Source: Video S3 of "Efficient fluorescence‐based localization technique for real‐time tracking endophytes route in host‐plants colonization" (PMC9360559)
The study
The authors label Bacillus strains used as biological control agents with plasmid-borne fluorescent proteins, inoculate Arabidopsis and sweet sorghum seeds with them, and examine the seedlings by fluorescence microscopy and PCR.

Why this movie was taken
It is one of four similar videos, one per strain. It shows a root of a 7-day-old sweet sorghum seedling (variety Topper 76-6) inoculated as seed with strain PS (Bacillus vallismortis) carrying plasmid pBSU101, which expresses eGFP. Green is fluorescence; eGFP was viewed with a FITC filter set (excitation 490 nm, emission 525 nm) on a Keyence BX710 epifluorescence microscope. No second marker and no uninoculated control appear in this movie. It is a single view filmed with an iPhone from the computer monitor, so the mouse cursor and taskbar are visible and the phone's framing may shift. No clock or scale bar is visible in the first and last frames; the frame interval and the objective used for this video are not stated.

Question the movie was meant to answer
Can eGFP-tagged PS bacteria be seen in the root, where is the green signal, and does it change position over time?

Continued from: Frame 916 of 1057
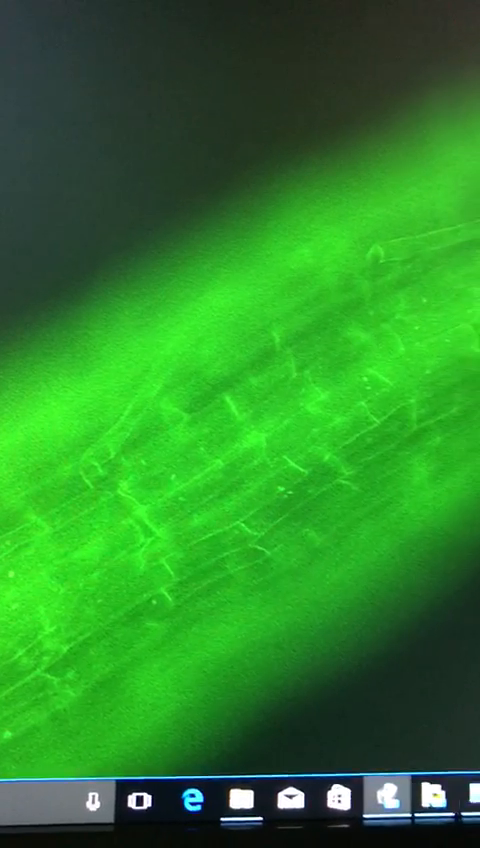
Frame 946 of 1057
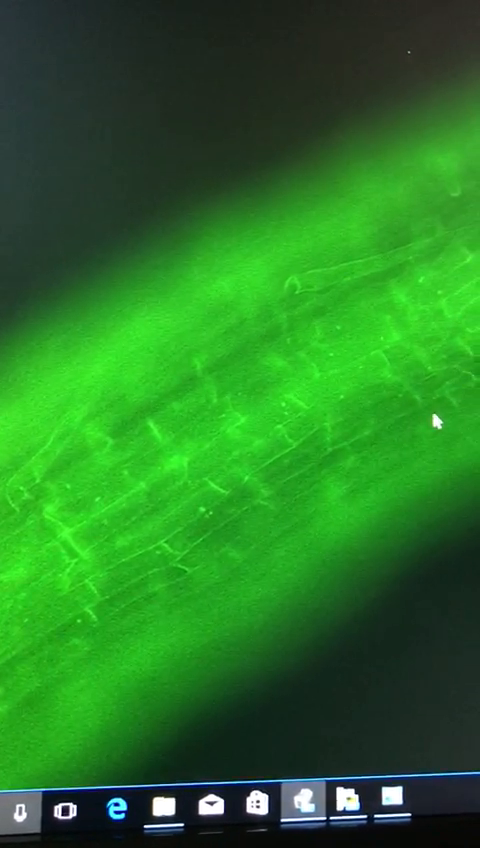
The root and its candidate bacteria keep their arrangement for about another second, if filmed at 30 frames per second. The compact speck group stays beside its short end wall and keeps its distance from the probable root hair's rounded cap, as PS cells bound to a wall or fixed plant granules would. Because the cap, the specks and the cursor shift together, the phone panned while the root stayed still on the monitor.

More of the hair returns to view, and its two smooth walls run past several neighbouring cells with no resolved rods. The short U-shaped tip near the same flank also reappears, so it has not newly grown. Candidate specks remain scattered among the inner files rather than gathering at either hair, which gives no support for hair entry at this stage. Dim or out-of-focus bacteria could still be there, since the blurred glow toward both root margins would hide them.

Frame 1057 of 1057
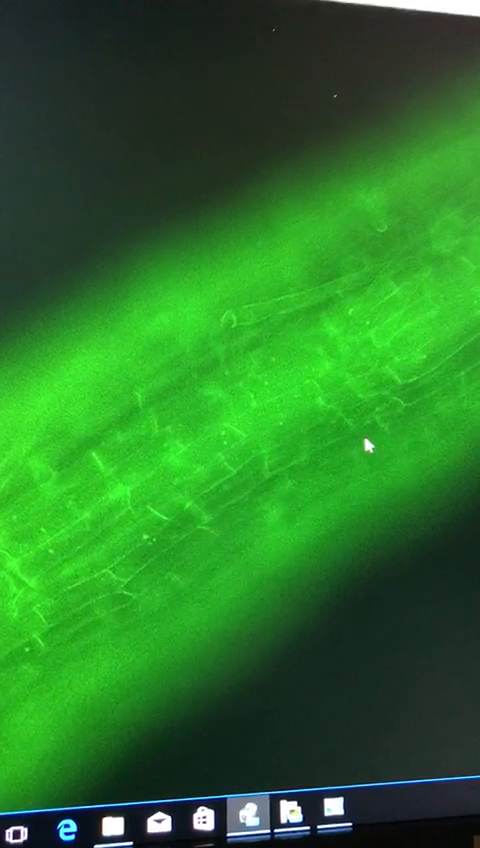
The root ends the movie with its cell files intact, and only small bodies within it have changed place. Over about 3.7 seconds, if filmed at 30 frames per second, the compact speck group keeps its arrangement, with points merging and separating through phone blur, so this is not division. The probable hair does not lengthen, and no resolved rods gather along it.

Set against the start, walls, hair and cursor hold together, yet several specks have crept by about a fifth to a half of the hair's width while others have not moved measurably. The two smaller specks of the group have turned around the brightest one, and the speck beside the hooked wall has drawn a little further from that wall's upper end. The monitor was therefore showing a changing picture, probably the live view, and this slow motion belongs to the specimen.

Such creep is far slower than swimming. Most moving specks lie inside cell outlines, so organelles in living cytoplasm are a good explanation; PS cells jostled in place remain possible. The continuous outlines and haze fit autofluorescence and out-of-focus tissue. Without an uninoculated root, eGFP bacteria are plausible but not shown.

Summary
A sorghum root takes up water and solutes through files of elongated cells. In other plants, endophytic bacilli feed on exudates, enter through hairs or cracks and live mainly in the apoplast. Here PS was supplied on the seed, so colonization before filming is unseen.

Across 1057 frames, about 35 seconds if filmed at 30 frames per second, the root shows no visible growth or rearrangement of its cells. Signal is diffuse through the tissue, sharper along end and side walls, and concentrated in scattered specks. Structures enter and leave the picture because the phone moves; walls, hair and cursor keep their relative places. Within that fixed frame some specks creep. The two smaller specks of the compact group turn around the brightest one, which stays beside its short end wall, and a speck near a slanted inner end wall moves about half the hair's width, mostly between frames 525 and 900. Others do not move measurably. The monitor therefore showed a changing picture, probably the live view. The period is too short to show division or tissue colonization.

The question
The movie answers the question partly. Location is clear for the signal but not for the bacteria: it fills the root as haze, follows walls and appears in specks among inner files (frames 1, 340, 670 and 1057). The specks are the best PS candidates, but no rods are resolved, and wall autofluorescence, organelles and out-of-focus tissue could explain the pattern. The paper's movies of the other strains show similar wall outlines, so these are not particular to PS, but those roots were inoculated too. Without an uninoculated root, eGFP-tagged PS is plausible but not demonstrated. Position does change, but only slightly: the bulk signal stays, while several specks creep by about a fifth to a half of the hair's width. No bright body crosses the central files at swimming speed in the four stretches examined; dim or out-of-focus cells could be missed.

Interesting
First, neighbouring specks move unequally, and most lie inside cell outlines. In *Nicotiana* leaf cells, Golgi, mitochondria and peroxisomes average 0.6–1.5 µm per second [PMC4591342]. If the hair is about 10 µm wide, the specks here average less, about 0.4 µm per second for the fastest one. They may be slow or loosely held organelles, or PS cells jostled in place. The movement is well supported; their identity is not. Compare uninoculated and plasmid-free-PS roots by spectral confocal imaging, with strain-specific FISH and a wall stain, and test whether blocking actin stops the creep.

Second, the probable hair's walls are smooth and carry no resolved bacterial cluster, while specks occur among inner files. PS may have entered elsewhere or already left the hair. Confidence is low, since the specks' depth and identity are unknown. Follow inoculated seeds from germination, imaging hairs and lateral-root cracks in optical sections.

Third, many end walls look brighter than side walls. They may hold more lignin or other phenolics, be seen more edge-on, or border bacteria. The contrast is fairly clear, its cause uncertain. Compare emission spectra and lifetimes with uninoculated roots, rotate the root, and test under ultraviolet light whether ammonia turns the wall emission from blue to green, as it does for ferulate [PMC7288016].

